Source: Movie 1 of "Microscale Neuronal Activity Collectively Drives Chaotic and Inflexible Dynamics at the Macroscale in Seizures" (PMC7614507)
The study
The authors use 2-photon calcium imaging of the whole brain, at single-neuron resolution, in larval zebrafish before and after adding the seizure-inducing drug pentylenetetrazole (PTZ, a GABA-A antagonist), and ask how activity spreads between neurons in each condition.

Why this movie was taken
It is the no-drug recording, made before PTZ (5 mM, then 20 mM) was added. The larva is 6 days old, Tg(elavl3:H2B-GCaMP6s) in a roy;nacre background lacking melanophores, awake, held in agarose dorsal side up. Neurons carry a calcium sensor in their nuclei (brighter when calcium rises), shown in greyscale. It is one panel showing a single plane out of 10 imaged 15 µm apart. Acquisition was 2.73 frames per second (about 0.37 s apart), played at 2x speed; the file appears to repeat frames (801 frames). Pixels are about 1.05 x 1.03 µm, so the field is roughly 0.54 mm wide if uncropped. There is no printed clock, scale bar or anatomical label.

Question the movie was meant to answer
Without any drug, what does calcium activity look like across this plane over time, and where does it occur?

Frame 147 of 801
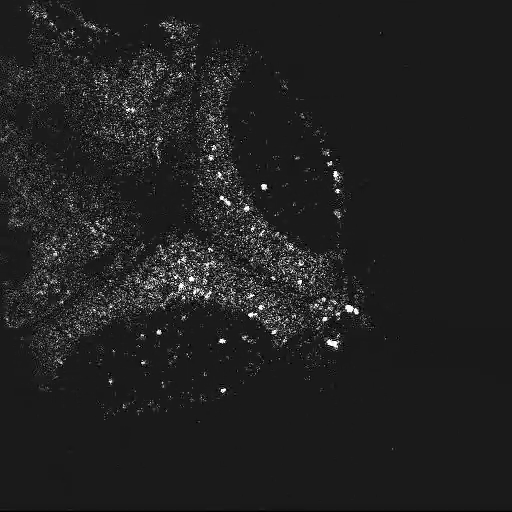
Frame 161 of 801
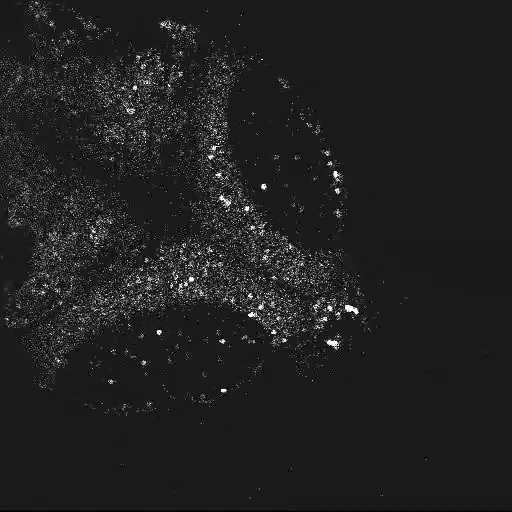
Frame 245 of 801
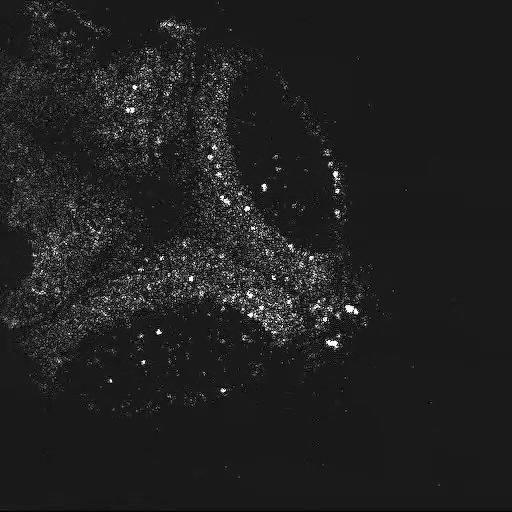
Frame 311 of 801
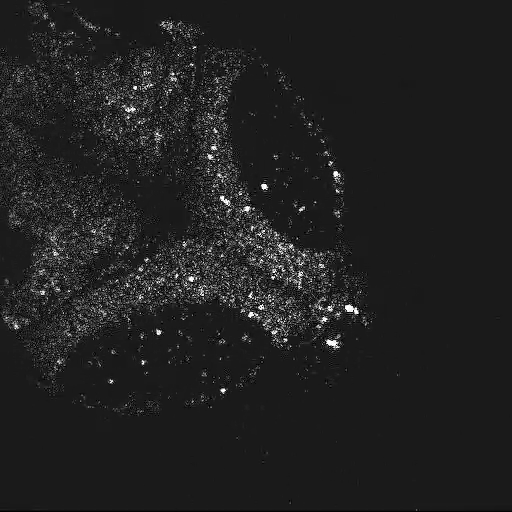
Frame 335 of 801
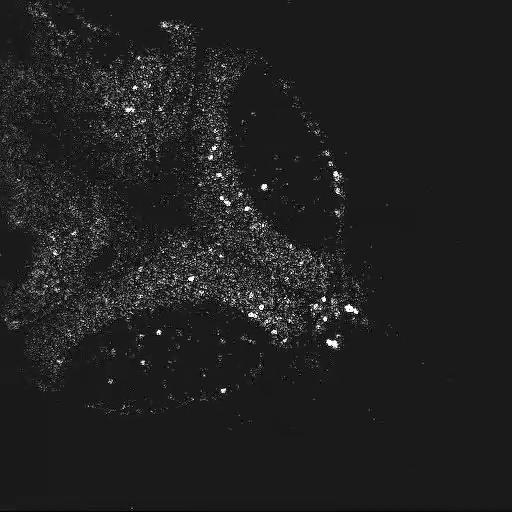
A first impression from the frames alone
The same rostral tectal group fires repeatedly, but its activity reaches the other tectum only sometimes and only in one direction. Seen: this rostral group rises at about 25, 57, 67, 100 and 121 s. The opposite middle layer follows strongly around 26-27 s, weakly around 57 s and strongly at 121-122 s, but stays quiet at 67 and 100 s. Bursts that start in the opposite rostral layer (about 44, 50 and 93 s) have no clear follower in the first tectum within a second or so. Burst size alone does not explain this: the 25 s rise is modest yet precedes a strong opposite assembly, while the stronger 67 s burst does not. Inference: transfer between hemispheres may be gated by the state of the receiving tectum, by which source cells fire (the 121 s burst centred on the rostral pole), or both groups may share an upstream drive with staggered arrival. Conditional propagation with inhibition intact is the baseline that PTZ might change.

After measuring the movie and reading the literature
Bursts in one midbrain half sometimes precede bursts opposite
In one undrugged fish larva, a recurring burst at the front of one half of the visual midbrain was followed within about 0.4 to 1.1 seconds by a burst in the other half three times out of five, but one pair ran the other way and there are too few bursts to call the traffic one-way or gated.

Tests that would decide this claim cannot be run here: a longer drug-free recording, the other nine planes, eye and tail tracking, and stimulation or a commissural cut. One test available, direction, did not support strict one-way traffic.

The larval tectum fires spontaneously in compact groups. The first reader proposed that one rostral group recruits the opposite tectum only sometimes and never in reverse.

The bursts are real: the picture is stable and the kept frames are distinct. The rostral group bursts five times, at 25, 57, 66, 101 and 121 s. The opposite middle layer follows 3 of 5, after 25 s (1.1 s later), 57 s (one frame, weak) and 121 s (about two frames), and not after 66 or 101 s. This matches the reader's labels. No circular shift gives 3 of 5, and dropping any single event does not change this. However, regions and windows were chosen after viewing, another baseline gives 2/4 or 1/3, and the lagged correlation before 118 s is not significant (r=0.17, p=0.19).

Source cells largely repeat between 25, 57 and 67 s, so neither identity nor size explains why 67 s failed to cross. Follower cells recur too (8 of 9 at 57 s fire again at 122 s).

Direction is weak. The reader's three opposite-side bursts have no clear follower, but at 134.4 s the opposite rostral layer rises one frame before a strong burst in the first tectum. Reverse following is 0/6 or 2/6 by target; Fisher p is 0.06 or 0.57. Joint asymmetry p is 0.023.

The gating idea has no support yet: activity in the receiving layer before bursts, and time since its last event, do not separate followed from unfollowed bursts (n=5). At 57 s both neuropils brighten in the same frame as the source burst and before the opposite cells, which favours shared drive for that event; the 25 and 121 s events do not show this.

Movie 2 (5 mM PTZ) gives 0 of 10; Movie 3 is synchronous. Both are drugged, so they neither repeat nor refute the baseline effect.

Shared or loose coupling is my best reading (60%), coincidence 29%, one-way gating 8%, artefact 3%. All are inferences. The source paper pools neurons into avalanche statistics and shows no left-right order in ten figures viewed. One-sided anterior assemblies (Bianco & Engert) and intertectal routes are published; only the event-level order in one fish is left as new.

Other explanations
1. State-gated, mainly one-way transfer between tecta (about 8%). FOR: size and source identity do not separate the followed 57 s burst from the unfollowed 67 s burst; asymmetry p=0.023. AGAINST: reverse pair (2/6); Fisher p 0.06-0.57; 0/10 in Movie 2; no visible state difference: Lm mean in the 4 frames before followed bursts was -0.45, 0.53, 0.31 SD and before unfollowed 0.37, -0.74; time since the last Lm event was 12.5 and 63.7 s (followed; first has none) v 9.2 and 43.6 s. n=5 cannot exclude gating.
2. Coincidence of independent assemblies, chosen after viewing (about 29%). FOR: 3 pairs, one source at only 3.4 SD, one weak follower; pre-118 s correlation p=0.19; 0/10 in Movie 2. AGAINST: no circular shift reaches 3/5; leave-one-out survives; follower cells recur.
3. Image artefact (about 3%). AGAINST: no drift, no repeated kept frames, local staggered events.
4. Source cell choice decides crossing: against it for 25/57 v 67 s (same cells, different outcome); untested for 121 s.
5. Burst size decides crossing: against it; order is 121 yes, 67 no, 57 yes, 100 no, 25 yes.

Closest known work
Nearest: PMC4386024 (Bianco & Engert 2015; passages read). Same: compact anterior tectal assemblies confined to one hemisphere, also with spontaneous convergent saccades. Differs: aligned to behaviour; no left-to-right event order in the passages read. Left as new: only the event-level order, 3/5 followed in one fish.
PMC6021757 (review; passages read): recurring spontaneous assemblies; enucleation data taken to indicate interhemispheric transfer. Same: assemblies and inferred crossing. Differs: no event-by-event crossing in passages read.
PMC6884480 (passages read): GABAergic intertectal neurons link tecta and are proposed to disinhibit the other side. Differs: evoked activity.
PMC6557330 (passages read): isthmic type II cells innervate both tecta, state-dependent facilitation proposed. Differs: hunting, no spontaneous left-right sequence in passages read.
PMC8075578, PMC6161857, PMC6424556: titles and openings only.

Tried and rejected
Artefact checks: nothing found. Burst size, source identity, rostral cluster drive: none separates followed from unfollowed bursts. Receiving-side state and time since last event: no separation, n=5. Correlation without the 121 s event: not significant, whereas event-count leave-one-out survives; both reported. Event lists of a check discarded because the baseline spread was zero; group z used instead. A check used a running-median baseline that pushed the 25 s source below threshold: 2/4 at threshold 3.3 and 1/3 at 4.0 (p=0.07), so the count depends on processing. Movie 2 with two baselines: no coupling. Earlier draft wrongly said neuropil adds nothing; a check shows a bilateral rise at 57 s. Needed but impossible here: longer drug-free recording, other planes, eye/tail tracking, stimulation or commissure cut.

